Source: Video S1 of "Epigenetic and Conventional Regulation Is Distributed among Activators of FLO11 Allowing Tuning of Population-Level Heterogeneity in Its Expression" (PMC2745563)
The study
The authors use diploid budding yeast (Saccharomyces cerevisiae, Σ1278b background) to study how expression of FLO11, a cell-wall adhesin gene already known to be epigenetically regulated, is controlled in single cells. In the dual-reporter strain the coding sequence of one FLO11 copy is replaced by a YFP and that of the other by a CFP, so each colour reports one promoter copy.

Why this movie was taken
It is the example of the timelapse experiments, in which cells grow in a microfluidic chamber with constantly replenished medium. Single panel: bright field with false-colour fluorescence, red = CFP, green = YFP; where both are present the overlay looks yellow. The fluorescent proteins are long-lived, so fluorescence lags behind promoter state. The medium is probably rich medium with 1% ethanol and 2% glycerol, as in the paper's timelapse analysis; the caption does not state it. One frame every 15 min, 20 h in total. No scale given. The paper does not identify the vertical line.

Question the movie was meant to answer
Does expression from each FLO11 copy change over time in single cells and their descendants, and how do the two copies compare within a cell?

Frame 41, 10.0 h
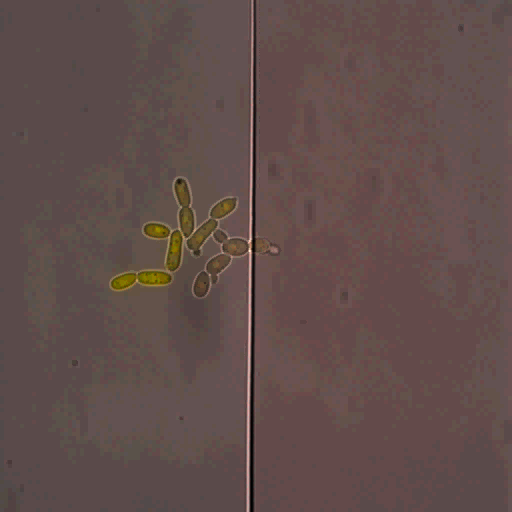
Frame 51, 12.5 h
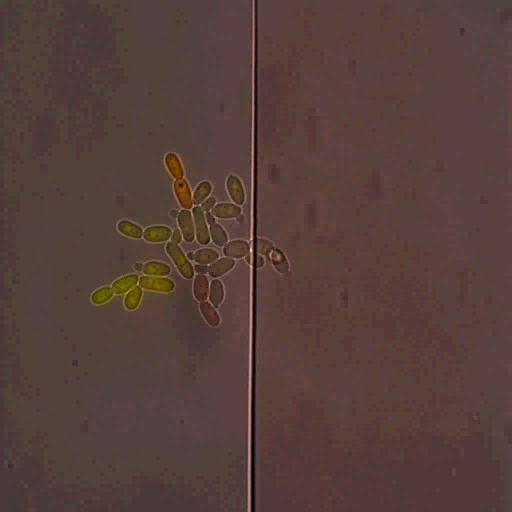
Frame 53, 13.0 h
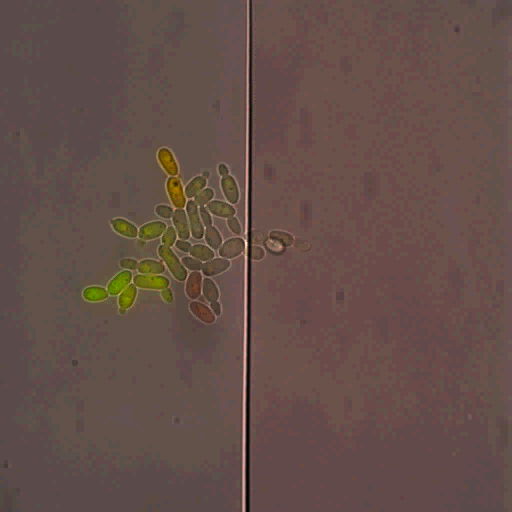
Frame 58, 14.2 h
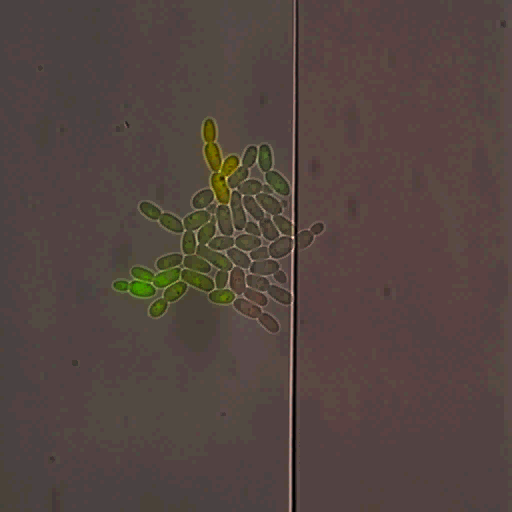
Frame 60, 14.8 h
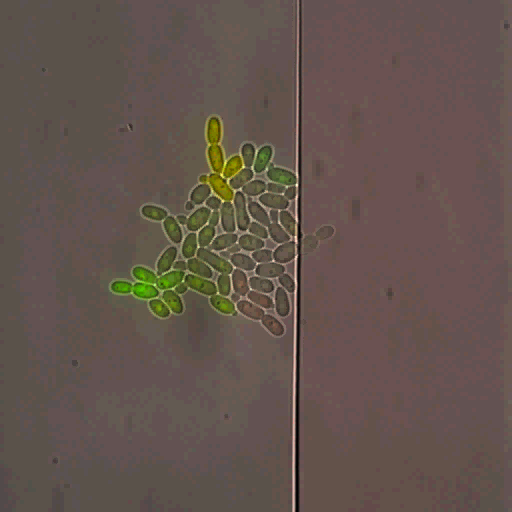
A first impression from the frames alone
Second FLO11 copy probably opens about 1.5 h after the first in the same cell, though openings are rare elsewhere. Seen: CFP rises in one dim cell from about 10.8 h while YFP stays low. YFP then climbs from about 12.2 h, and the descendants hold both reporters. Established: stable protein cannot increase without synthesis. Inference: most neighbours open neither copy for hours, so two openings so close together in one cell may mean a shared, primed trans state that raises the odds for both copies while the local step stays random. Chance, or faster CFP maturation after a joint opening, remains possible. A 1.5 h gap is long for maturation alone. Global overlay drift toward YFP by 13.0 h weakens the late part.

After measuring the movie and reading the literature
Second FLO11 copy opens soon after first
In one yeast cell one copy of the FLO11 gene turned on and the other followed about an hour later; this happened within 1.5 hours in only 1 of 7 such lineages, and although the paper tested for a link between the copies and found none, this one movie is too small to decide.

The deciding test first: it needs raw two-channel lineages, many first openings, and swapped colours. It cannot be run on this single overlay movie, so the cause of the close pair stays untested.

What is seen is solid for one cell and its bud. At the upper end of the colony, a cell carrying faded CFP and YFP brightens in CFP at frame 45 (11.0 h) while YFP stays flat. YFP starts to climb between 11.75 and 12.25 h. Summed over cell and bud it rises about fourfold, so it is new protein. A fading neighbour arm loses green over the same frames and a CFP-only cell gains none, so drift and bleed-through are poor explanations. The gap is about 1 h rather than 1.5 h.

How often does this happen? By eye I counted 8 first openings after 10 h. Seven could be followed for 1.5 h, and only the focal one (1 of 7) opened its second copy in that time. Over all follow-up, 2 of 8 did; the other is the left tip, with YFP first and a modest CFP rise about 5 h later.

What does it mean? The paper already plots the step from CFP only to both ON, and finds its rate equal to that from both OFF to one ON. That favours chance. Three results go the other way. A crude within-movie comparison gives a second-copy rate 3.6-12 times the first-copy rate, with one-sided p from 0.017 to 0.13; it is post hoc and includes the cell that raised the question. The paper's own rate predicts roughly 80-200 first openings where I counted 8, so it cannot be used to call the pair ordinary. Missed dim openings are one possible reason. Finally, cells in Fig S4, in the same medium as the time-lapse analysis, lie mostly on the both-OFF to both-ON diagonal by eye, although the paper cautions that long-lived protein obscures promoter state.

I keep chance as the leading account (about 65%), with a shared state at about 25%. The paper's test had few events (24 OFF-to-ON switches). In another yeast system some silenced regions do correlate within cells (PMC3699475).

Verdict: a real example of a transition class the source paper already plots. The proposed primed state is neither shown nor excluded here. Left as new is one gap of about an hour, so interest is low.

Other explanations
1. Shared state raising the odds for both copies: about 25%.
For: the within-movie rate ratio, the diagonal clouds in Fig S3 and S4.
Against: the paper's direct rate comparison (Fig 2D-E) and Fig 3D; 6 of 7 lineages stayed single for 1.5 h. The paper's comparison rests on few events (24 OFF-to-ON switches in Fig S7), so modest coupling is not excluded. No activator was imaged.

2. Joint opening with CFP appearing faster: about 5%.
For: one colour leads by about an hour.
Against: the left and lower-edge CFP-only groups stayed CFP-only for about 2.75-3 h; the left tip shows the reverse order. Maturation times were not measured and no source was found for them.

3. Overlay drift, bleed-through or scaling: about 3%.
For: uncalibrated overlay, green shift at frames 52-53, dip from subtraction at frames 45-46.
Against: the reference arm falls as the focal cell rises; the lower CFP-only cell has G about 3-15 in frames 49-54; the rise survives crosstalk 0-0.3. Single-reporter strains show little bleed-through by eye (Fig S2).

4. Old YFP only: about 2%. Total YFP in cell plus bud rises about fourfold.

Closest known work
PMC2745563 (source, opened): nearest. Same strain, assay and transition class; it tests the same coupling and reports none. What is left as new is only this cell's roughly 1 h gap and the untested distribution of such gaps.

PMC3699475 (opened at passages): time-lapse of two fluorescent reporters in single budding yeast cells; HMR and HML regions correlate, telomere VR and HM regions do not. Different loci, not two alleles of FLO11.

PMC11827858 (opened at passages): time-lapse FLO11-yEGFP conversion in mutants; one reporter, no two-copy comparison.

PMC8617999 (review, opened at passages): FLO11 toggle; no two-copy coupling in the passages read.

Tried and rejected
Drift: rejected with the falling reference arm. Bleed-through: varied 0-0.3. Inheritance of old YFP: rejected by summing cell plus bud. Chance estimate from the paper's rate: withdrawn, because that rate over-predicts first openings in this movie about tenfold or more. Hazard ratio within the movie: run, went against my first reading, but too crude and post hoc to decide. The area-based cell count is too high (about 272 at the end versus about 170 by eye), hence the range of 450-900 cell-hours. Counting quadrants in Fig S4: failed, no output.

